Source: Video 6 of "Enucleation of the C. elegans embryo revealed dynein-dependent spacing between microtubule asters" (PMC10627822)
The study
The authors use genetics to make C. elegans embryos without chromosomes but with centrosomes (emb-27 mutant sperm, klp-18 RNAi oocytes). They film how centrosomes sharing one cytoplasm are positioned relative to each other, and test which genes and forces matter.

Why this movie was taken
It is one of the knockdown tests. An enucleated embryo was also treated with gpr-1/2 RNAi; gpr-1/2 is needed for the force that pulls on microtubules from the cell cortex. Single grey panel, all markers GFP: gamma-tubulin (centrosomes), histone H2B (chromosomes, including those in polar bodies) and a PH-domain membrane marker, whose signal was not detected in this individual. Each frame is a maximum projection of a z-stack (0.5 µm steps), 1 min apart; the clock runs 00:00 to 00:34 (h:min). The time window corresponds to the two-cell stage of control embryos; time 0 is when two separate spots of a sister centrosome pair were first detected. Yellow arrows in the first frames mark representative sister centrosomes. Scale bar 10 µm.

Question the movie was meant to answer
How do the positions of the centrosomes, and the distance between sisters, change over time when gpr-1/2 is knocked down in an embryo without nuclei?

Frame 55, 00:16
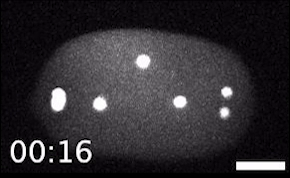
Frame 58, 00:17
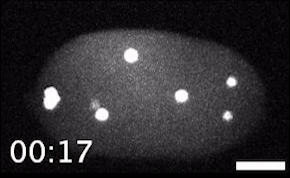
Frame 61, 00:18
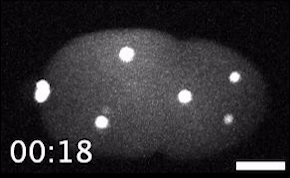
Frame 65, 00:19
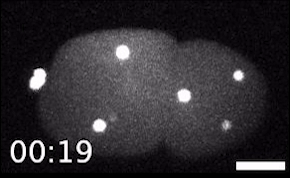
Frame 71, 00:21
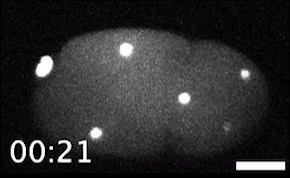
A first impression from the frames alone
Sister and non-sister centrosomes end at similar spacings, and the marked sisters part around a neighbouring aster. Seen (approximate, read from the contact sheets): by 00:16 the inner mid-embryo centrosome comes to about 9.5-10 µm from both marked sisters. It is nearly equidistant from them, and their axis has turned almost perpendicular to the line joining it to them. The stalled marked sisters then part along that perpendicular axis (4.2 to 7 to 10.4 µm by 00:19). At 00:19 these three form a near-equilateral triangle with sides of about 10-12 µm. The two mid-embryo centrosomes and the bright third-pair centrosome form a looser triangle of about 15-18 µm. At 00:29, nearest spacings among the remaining four are about 16-18 µm, whether or not they are sisters. The notes follow sister distances only. Inference: asters that share cytoplasm may space themselves by mutual exclusion regardless of sisterhood, with the inner aster acting as a wedge that sets the direction and timing of the marked split. Two independent bursts, or simple confinement, could give a similar layout.

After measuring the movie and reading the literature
Centrosome pairs part as the cell changes shape
In one worm embryo without nuclei, sister and non-sister centrosomes do end up at similar distances, as the authors already argue, and the stalled pair parted as the whole embryo changed shape; a neighbouring centrosome wedging it apart is not needed to explain this, though one is not excluded.

First, what cannot be tested here: cause. No flow is imaged, nothing is ablated, depth is missing, and only one gpr-1/2 embryo is available.

The first reader saw centrosomes settle at comparable distances whether or not they are sisters, and suggested that an inner centrosome wedged the marked pair apart. The distances hold in this embryo. The inner centrosome is 9.8 and 9.4 µm from the marked sisters at 00:16; they stall near 4.2 µm, then part to 10.3 µm by 00:19. At 00:29 the four remaining have nearest spacings of 15.5–18 µm. But the even layout holds for five of six centrosomes: the dim sixth lies about 3 µm from its partner in projection, and with it the minimum spacing is no better than random.

The wedge is not needed. The pair's axis was already nearly perpendicular to the inner centrosome at 00:02–00:10, when that was 11–14 µm away. In Video 8 (gpr-1/2;dyrb-1), the one movie able to test this, a stalled pair with no inner neighbour in view parts just as fast. That is one embryo of another genotype, so some help from a neighbour in Video 6 remains possible.

What does coincide is a change of cell shape. In Video 6 the marked pair begins to part in the minute when the embryo begins to lengthen (r = 0.72 over 19 steps). In Video 8 the marked pair also parts as the embryo lengthens and furrows. The paper's flow-free simulation rises smoothly and levels off early (Fig 5D), unlike this stall and burst. Several measurements go the other way. The mid-embryo sisters in Video 6 jump a minute before the shape change; the third pair is ambiguous; in Video 8 the correlation is weak (0.33–0.41), another pair resolves three minutes later, and the embryo was long and indented earlier without the pair parting. So elongation is not sufficient, and timed cytoplasmic pulling is a live alternative. I put the shape-change trigger at about even odds.

Sister-independent spacing is a stated conclusion of the source paper and is built into its model. Fig 3B plots only sisters for gpr-1/2, while Fig S4 shows all six trajectories of one gpr-1/2 embryo. Nucleus-free asters also repel in Drosophila explants. The finding is therefore largely ordinary. Aligning the authors' five gpr-1/2 embryos to elongation onset would decide the remainder: tighter alignment than to centrosome age would favour flow.

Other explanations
1. Inner aster as wedge: about 15% as a main cause. For: B closes from 12.5 to 9.4 µm just before the split. Against: axis set before B came near; V8 parts without one. V8 is another genotype, n = 1, so a contribution in V6 is not excluded; the source model gives every neighbour some influence.
2. Timed dynein-dependent cytoplasmic pulling, no flow needed: about 25%. For: A–B leads the shape change; the force remains in gpr-1/2 RNAi. Against: late bursts also in V8 and in dhc-1 RNAi (V7, by eye); smooth simulated curve.
3. Confinement alone giving the even layout: not excluded. For: 6-centrosome minimum spacing equals chance. Against: five at 00:19 and four at 00:29 are more even than random.
4. Artefact: M2 and C' dimming is probably depth; it cannot produce the in-plane parting from 4.2 to 10.3 µm.
The remainder (about 10%) is a mixture or something unlisted.

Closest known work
PMC10627822 (source, opened): same sister-independent spacing and a late myosin-driven movement; non-sister distances only without gpr-1/2 RNAi, burst analysed only in dhc-1 embryos.
PMC10911390 (opened, passages): nucleus-free Drosophila asters repel and reach a steady spacing; different species, pushing-type force.
PMC7511230 (abstract only): stoichiometric cortical pulling model of nematode spindles, not multi-aster.
PMC7401816 (abstract only): dynein-mediated polar relaxation and furrow timing in C. elegans, not spacing.
Left as new: only the possible timing link in gpr-1/2 embryos, from one such embryo.

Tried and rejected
Peak finding with weighted centroids failed on saturated spots and timer text; replaced by component centroids, where M1/M2 merge at 00:00–00:01 and A/B at 00:00–00:02. A check's V8 furrow (zeros), C' search (locked on C's edge) and some V8 separations (cycles 0–2, 18, 25 on) were wrong; redone in checks. V7 furrow trace is outline bumps, not used. Wedge as a necessary cause rejected. An earlier, stronger claim that elongation sets the timing of all pairs was dropped after a check. No identity tracking in V2, V4 or V9.

